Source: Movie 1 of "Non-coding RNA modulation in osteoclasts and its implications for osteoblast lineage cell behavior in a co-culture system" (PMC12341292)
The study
The authors transfect mature human primary osteoclasts with siRNA against the long non-coding RNA DLEU1, a miR-16 mimic, or matching controls, then co-culture them on bone slices with untransfected human primary osteoblast lineage cells, without serum or added RANKL.

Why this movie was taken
It is part of the basic description of the co-culture. Osteoblast lineage cells were labelled with the membrane dye Vybrant DiO (green). In the full set-up, osteoclasts carry SiR-actin and the bone surface is stained with rhodamine, but only green is seen in the frames supplied. Confocal time-lapse, 10x objective, about 20 µm optical section, fields of 0.3 to 0.4 mm2; about 31 min per frame, recordings up to 72 h. Single panel; no clock or scale bar is visible. A white arrow added by the authors appears in the last frame. The transfection condition shown is not stated, and the match to Movie 1 is inferred from file order and the green channel.

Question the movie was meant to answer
How do the osteoblast lineage cells behave over time under these culture conditions?

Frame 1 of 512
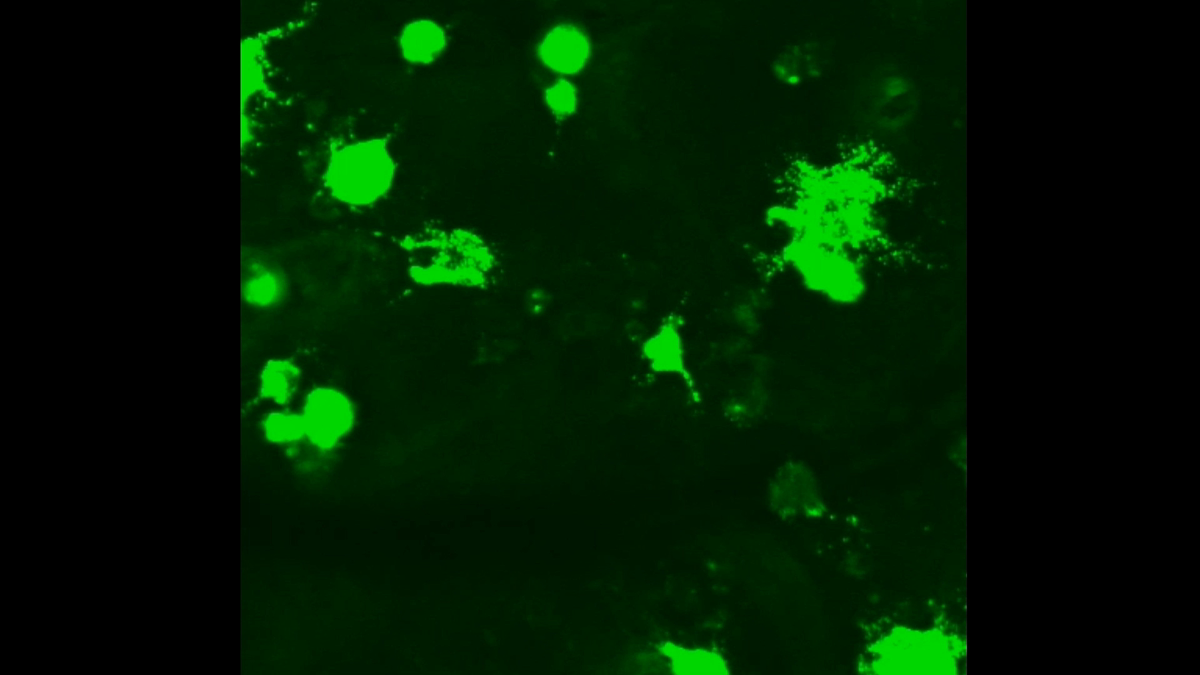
Bone remodelling depends on two cell types sharing one surface: osteoclasts, which dissolve mineral and collagen, and osteoblast lineage cells, which in vivo move onto resorbed bone and rebuild it. Here human osteoblast lineage cells share a bone slice with osteoclasts transfected to alter DLEU1 or miR-16, or with controls. There is no serum or added RANKL; a closely matching protocol keeps M-CSF in the medium (PMC12266958), which would help osteoclasts more than their partners. The movie asks how the osteoblast lineage cells attach, spread, migrate, touch and survive. DiO lies in their membranes and is gradually internalised, so it traces cell shape and vesicles but not differentiation; osteoclasts and bone are not shown in this channel.

The population starts sparse and mixed in its degree of adhesion. Several cells are compact and round, probably not yet spread, though dying or mitotic cells could look similar. Others have engaged the substrate: one has a broad, granular, ragged sheet extending from a dense body, another a thin process, and a third short spikes around a rounded body. The granules fit dye in endosomes and thin membrane. Some cells touch in small clusters, possibly by chance at seeding. The authors' three-channel recording of this same field shows more actin in the faint, speckled bodies than in the labelled cells, so some are probably osteoclast lineage cells that picked up membrane, rather than weakly labelled osteoblast lineage cells.

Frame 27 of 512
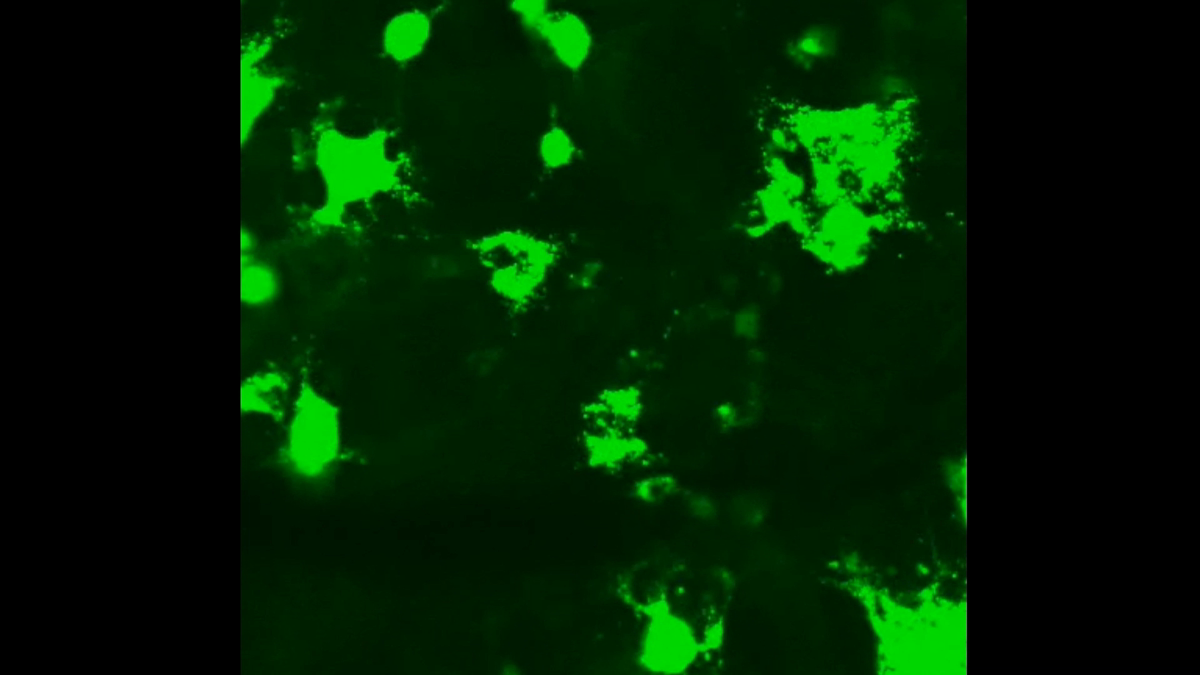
The osteoblast lineage cells are moving from settling to spreading and crawling, so most of the compact cells in the first note were probably unspread rather than dying. A large, rounded cell has become star-shaped, anchored at several corners, and the cell below it has sent out branching processes. Integrin adhesions to bone collagen and actin-driven protrusion probably power this, even without serum.

The small cell with one process first stretched, then flattened into a thin, granular sheet and shifted away, leaving speckles behind that may be retraction fibres or shed membrane. A neighbouring ragged cell crawled steadily across the bone.

Contacts are changing too. One small cell left its round partner, whose body then elongated and resolved into two lobes; division is possible, but so is a hidden neighbour sliding out. The authors' three-channel recording of this field puts two ring-forming osteoclasts here, so the small cell is travelling down the strip between them and the star is spreading at the edge of one. The large sheet widened and opened a gap, suggesting it may contain more than one cell. Each image is held for about six movie frames, so at 31 min per image this took about two hours.

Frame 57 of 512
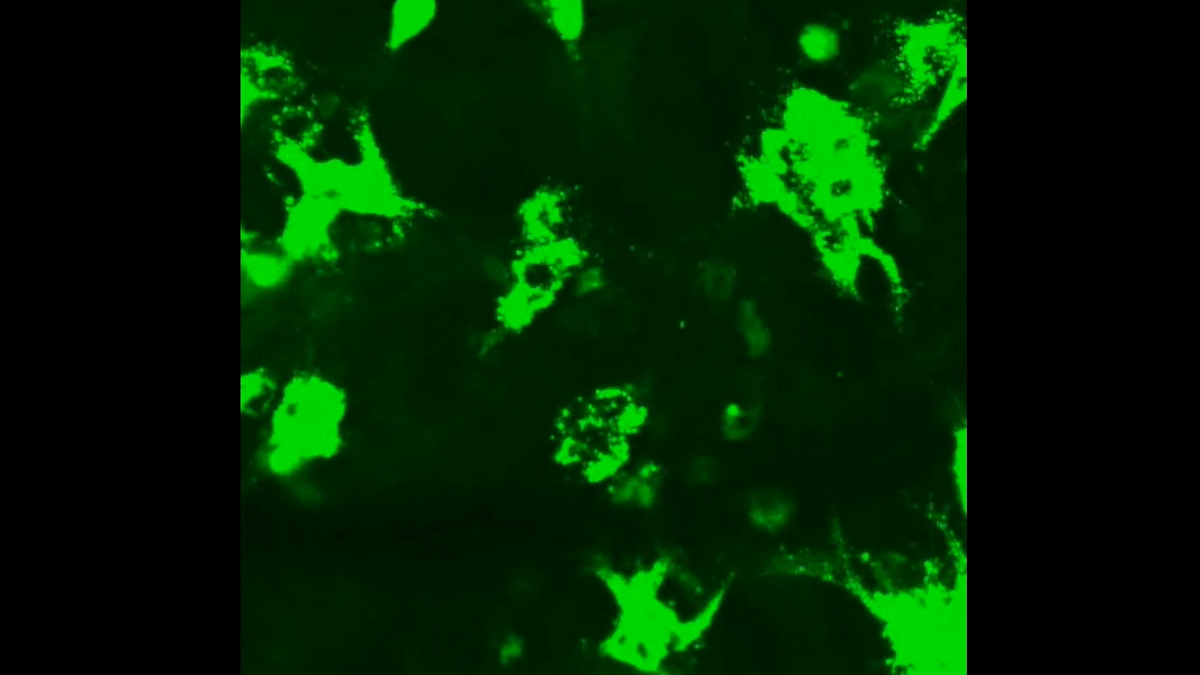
The osteoblast lineage cells are now polarising, and their neighbours the osteoclasts shape where they can spread. The star-shaped cell pulls its body into arms with concave edges between them. In the authors' three-channel recording of this field, its longest concave edge lies along the actin ring of an adjacent osteoclast, so a neighbour in the way, as well as actomyosin tension held by a few adhesions, probably sets its outline. Its lower counterpart trades a fringe of branches for a few firm points, while the large corner cell sends a long, thin process toward it. The oval cell on the opposite side finally flattens, further evidence that compact cells were often late spreaders.

The small cell that left its partner comes out of the strip between two osteoclasts, reaches the ragged cell, flattens and appears to touch it. Attraction is possible, but so is confinement or chance. Both show dark centres ringed by dye, probably nuclei surrounded by labelled membrane and vesicles.

The broad sheet draws in its granular margin and extends a forked tail where an actin-rich cell, probably an osteoclast, has just spread against it; its several dark areas leave open whether it is one cell or more. New cells crawl in beside it. At 31 min per image, this took about 2.6 hours.

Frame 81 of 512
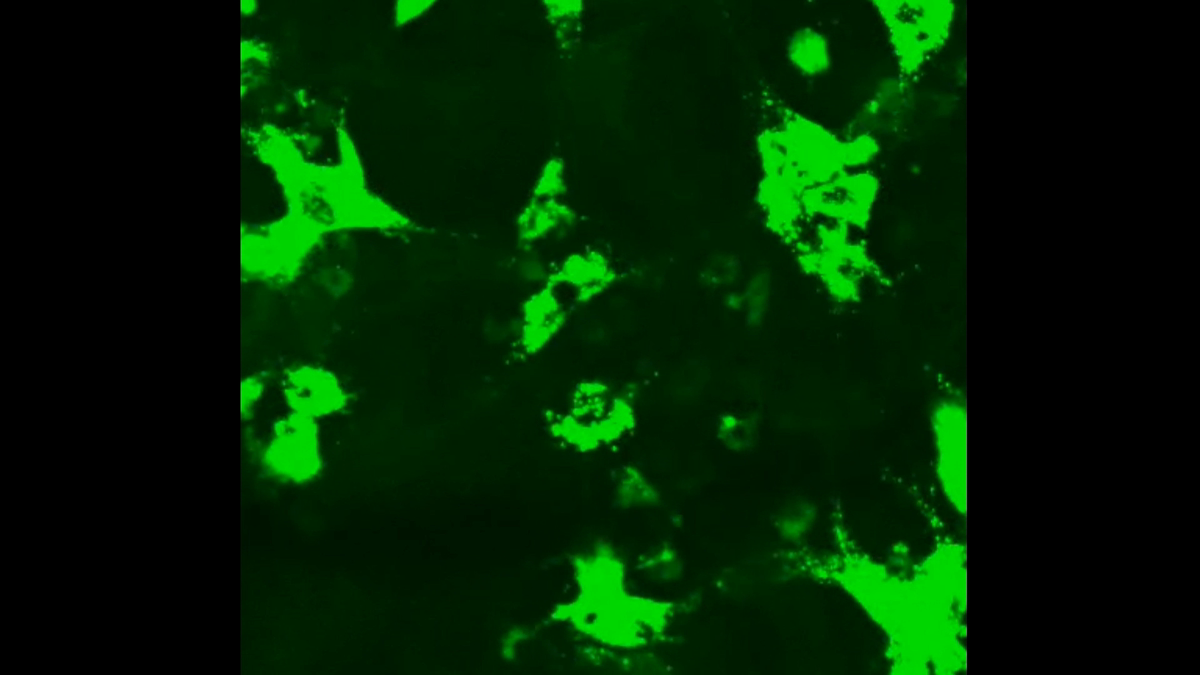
The osteoblast lineage cells are making contacts and giving them up, so their encounters so far look brief rather than like the start of a stable layer. The small crawler and its ragged partner touch, then part within about two hours, both narrowing as the gap opens. Contact inhibition of locomotion, known in fibroblasts, could explain this; so could independent crawling. It weakens the idea of lasting attraction.

The lower star-shaped cell briefly encloses a gap with its arm toward the corner cell, then withdraws it, shifts away and sends a thin process the other way. The upper star draws its fringe into a taut edge and extends a beaded tip. That edge still borders the osteoclast's actin ring in the three-channel recording of this field, so the star skirts the osteoclast and does not spread into its area.

The compact oval body resolves abruptly into two touching cells, each soon with its own dark centre. It began as two round bodies in contact that slid together, so overlapping cells separating is likelier than division. The broad sheet retracts its forked tail and develops internal seams as the actin-rich cell, probably an osteoclast, overlaps more of its lower edge. Several cells under strain now fit better than one.

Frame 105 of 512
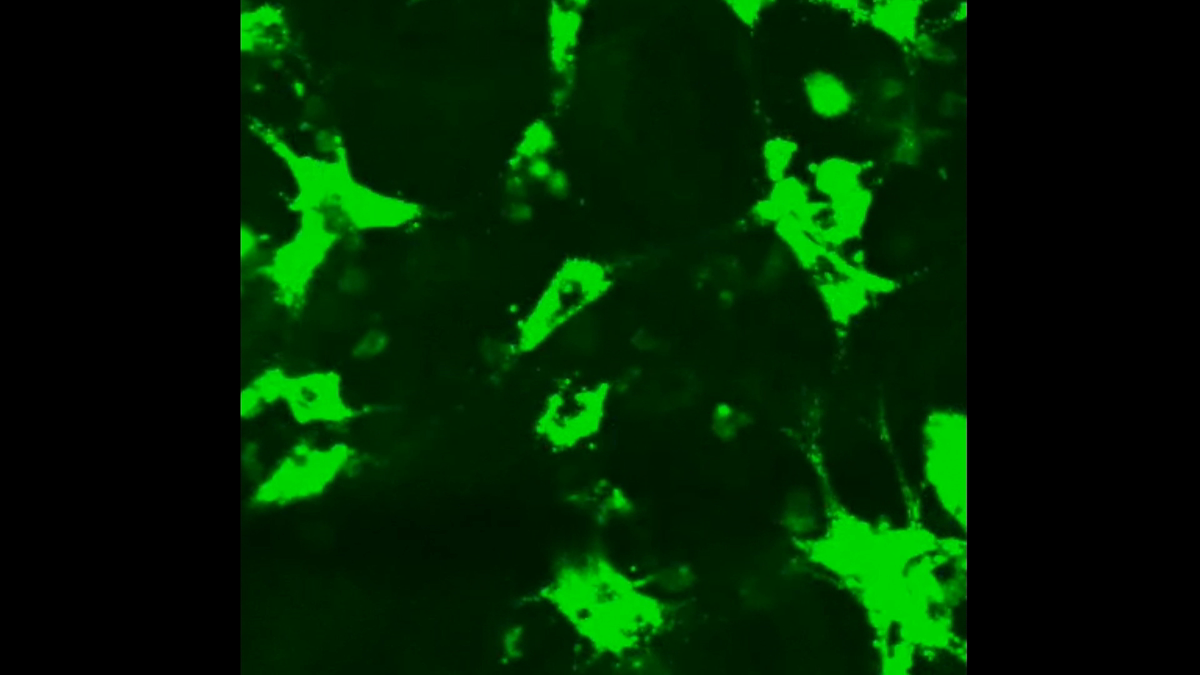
The osteoblast lineage cells are loosening their contacts and becoming more individual. The broad sheet contracts, then opens within the last few sampled frames into lobes and strap-like bodies, making several adherent cells the best reading. In the authors' three-channel recording of this field, a large actin-rich cell, probably an osteoclast, is pressed against and over the sheet's lower edge throughout. Osteoclasts can induce contact inhibition in osteoblasts through semaphorin 4D (PMC5482063), so repulsion is possible here; cell-cell adhesions yielding to contractile pull would look similar. The former oval pair also separates, and both partners flatten into angular, migratory shapes.

The ragged cell tightens into a smooth spindle around a dark, probably nuclear centre, a sign of stronger polarity. The osteoclast ring beside the upper star collapses, but the star does not yet move in. The lower star gives up its broad arm for short spikes, while the corner cell lengthens two beaded processes. Because its body is not retreating, these look more like exploratory protrusions than retraction fibres.

The small tapered cell beyond the ragged one breaks into rounded globules in the strip between the osteoclasts. Apoptosis is plausible without serum, but blebbing, squeezing or partial detachment could look the same, and DiO cannot report death. Its neighbours remain spread, so any loss is local.

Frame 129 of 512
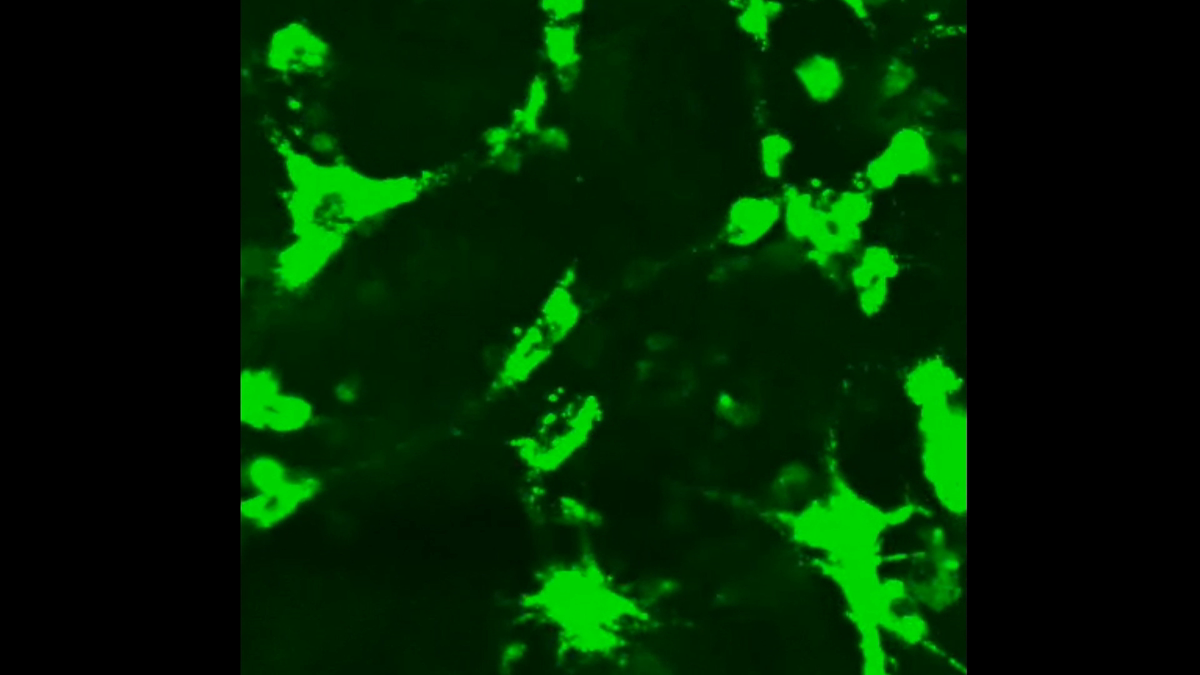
The osteoblast lineage cells finish breaking up the former broad sheet, showing that it was a cluster of separate cells. The cluster first draws together, then one partner separates and rounds. Another cell stretches into a strap, anchors its tip near a faint neighbour, and snaps free late in the interval. Front adhesions probably held while contractility broke the remaining contacts, leaving a lobed central body and a smaller cell beyond it. The three-channel recording of this field shows the actin-rich cell under the cluster, probably an osteoclast, changing shape at the same time, from a broad disc to an arch, so its movement may also have pulled the cells apart.

Contraction also dominates elsewhere. The corner cell narrows, loses one long process and shortens the other, so those probes were transient. The lower star is ringed by spikes, either filopodia or retraction fibres. The ragged cell thins along a faint line shared with distant cells, possibly fine processes or a groove in the bone guiding them.

I would soften the earlier suggestion of apoptosis: the globular cell regains an elongated, branched body, and the upper star's beaded tip now extends toward it.

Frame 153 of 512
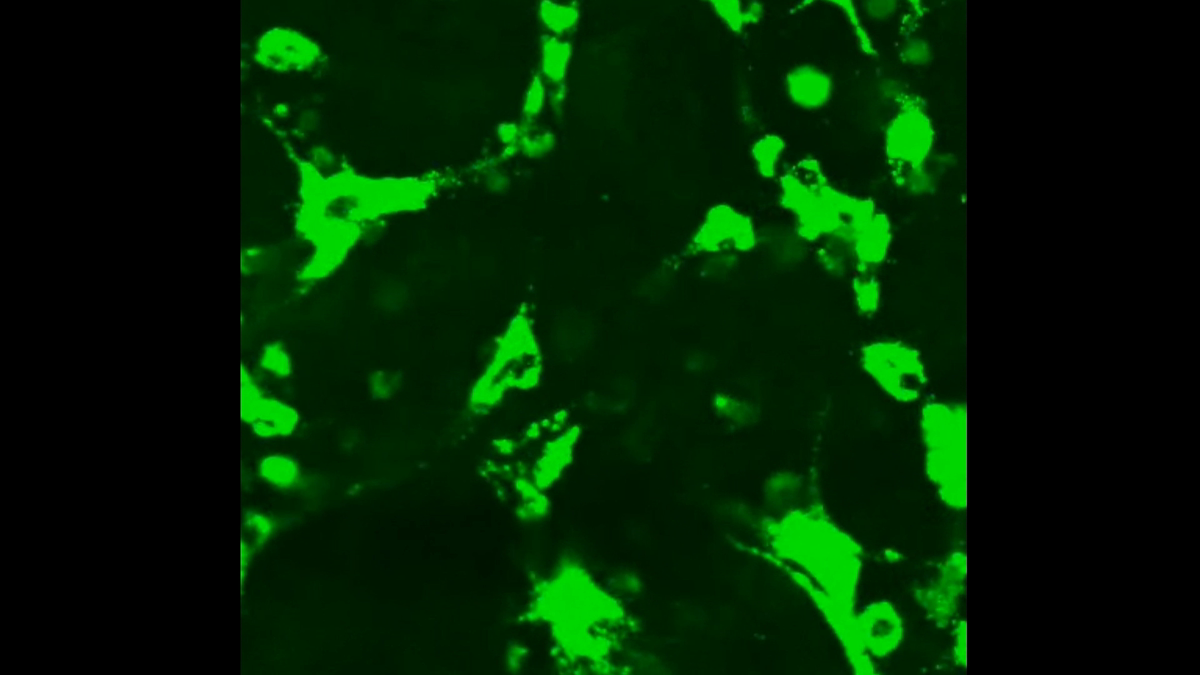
The osteoblast lineage cells are withdrawing side probes and moving along clearer axes, while still exchanging contacts. The corner cell loses its short arm and most lateral spikes, leaving a smoother, tapered body. A strand then peels from one flank while its tip stays extended, as expected if tension pulls the body from an edge still held by adhesions; a separate thin cell is also possible. Its faint upper process persists, so the loss is selective.

A smaller cell leaves the large marginal cell early in the interval and flattens around a dark, probably nuclear area. Meanwhile, the lobed central body meets the small cell beyond it, so separation is reversible. In the three-channel recording it lies over what remains of the actin-rich cell, part of which has pulled away as a strap. Their former partner moves away along its thin process, probably a leading protrusion.

The spindle broadens into a wedge as it migrates. Its neighbour breaks into speckled patches just as the edge of another actin-rich cell, perhaps an osteoclast, reaches it, so it may be retracting or being overrun. The upper star's beaded process reaches the formerly globular cell; contact or signalling remains unproven.

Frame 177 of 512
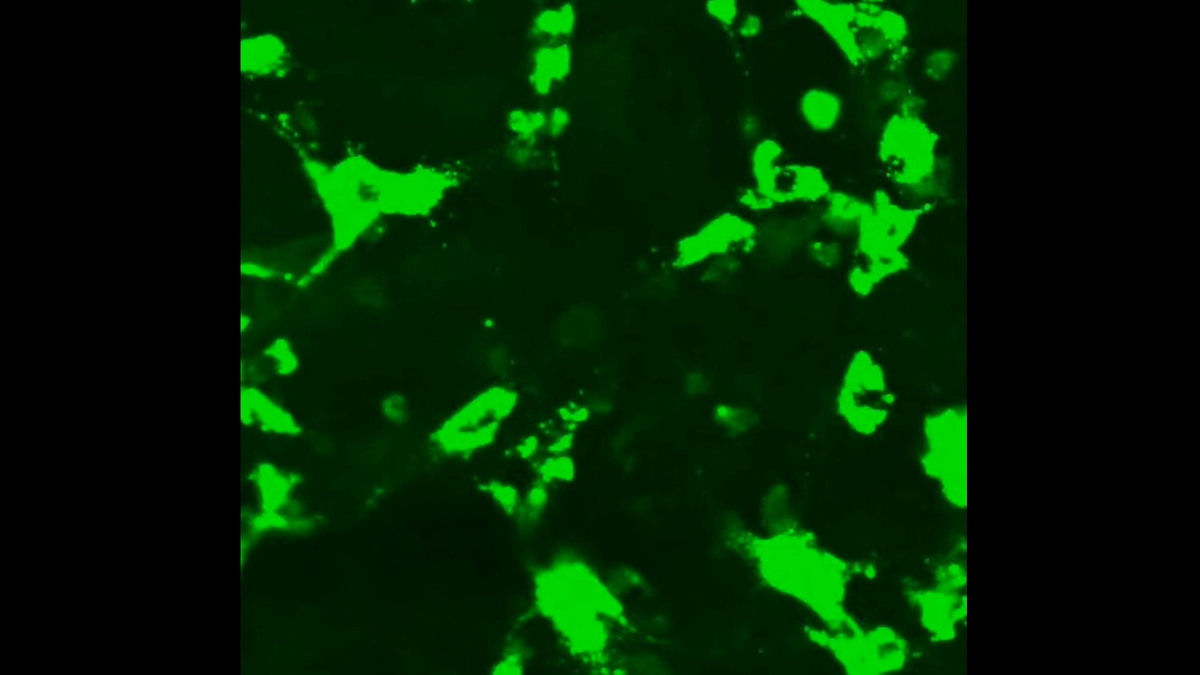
The osteoblast lineage cells are swapping partners rather than building a stable layer. The lobed central body splits: one part arches toward the small rounded neighbour and joins it around a dark gap, while the other pulls away and takes up the small cell on its far side, becoming spiky and polygonal. Local protrusion and contractility probably outcompete weak adhesions, although overlap could mimic joining.

Other links fail too. The upper star's beaded bridge to the globular cell disappears late, but its lower arm thins toward a process newly extended by a cell at the margin. The corner cell loses its flank strand, then its upper process, so the selective loss noted earlier did not last. Its small neighbour flattens into a forked shape.

The wedge-shaped cell becomes a rod and crawls on. Its patchy neighbour gathers into a strap before fragmenting again, which argues against simple retraction remnants; a thin, uneven cell or blebbing fits better. Compact cells at the margin still spread, so adhesion remains active without serum.

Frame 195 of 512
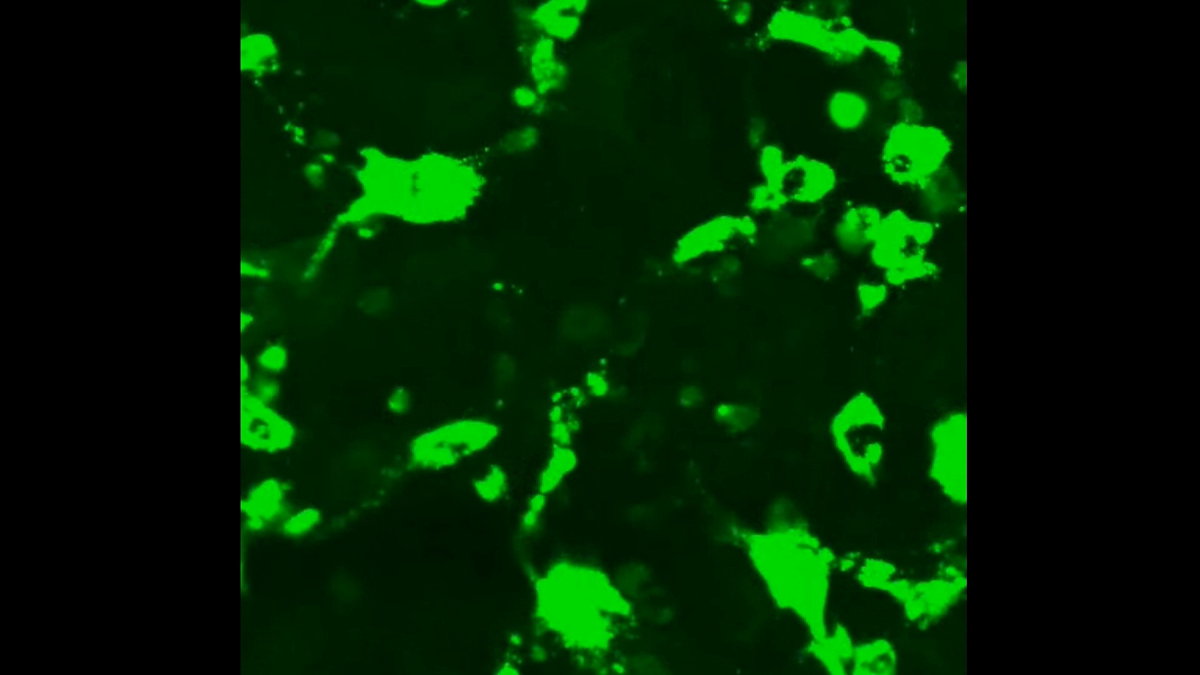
The upper star-shaped cell is turning from a many-armed anchor into a directional crawler. It draws in the arm on its far side, leaving speckles that may be shed membrane, while its body shifts into a broad, ragged front. The three-channel recording of this field shows this front entering ground that an osteoclast's actin ring held until about five hours earlier and that the star had skirted. Its other arm stays behind as a thin tail, so the approach to the marginal cell's process ends with a widening gap. Rear adhesions probably yield or stretch as contractility pulls the body forward.

The rod-shaped cell instead changes direction: it stretches one tip, then withdraws it and shifts the opposite way, along a faint beaded line and onto the edge of an actin-rich neighbour. Its patchy neighbour forms a beaded strand and sheds or uncovers a compact body; blebbing, fragmentation or overlapping cells remain possible.

Beyond the corner cell, a marginal cell sends an arm toward it, while the polygonal cell separates from a small partner. A round cell nearby stays unspread, perhaps poorly attached. At 31 min per image, this took about 1.5 hours.

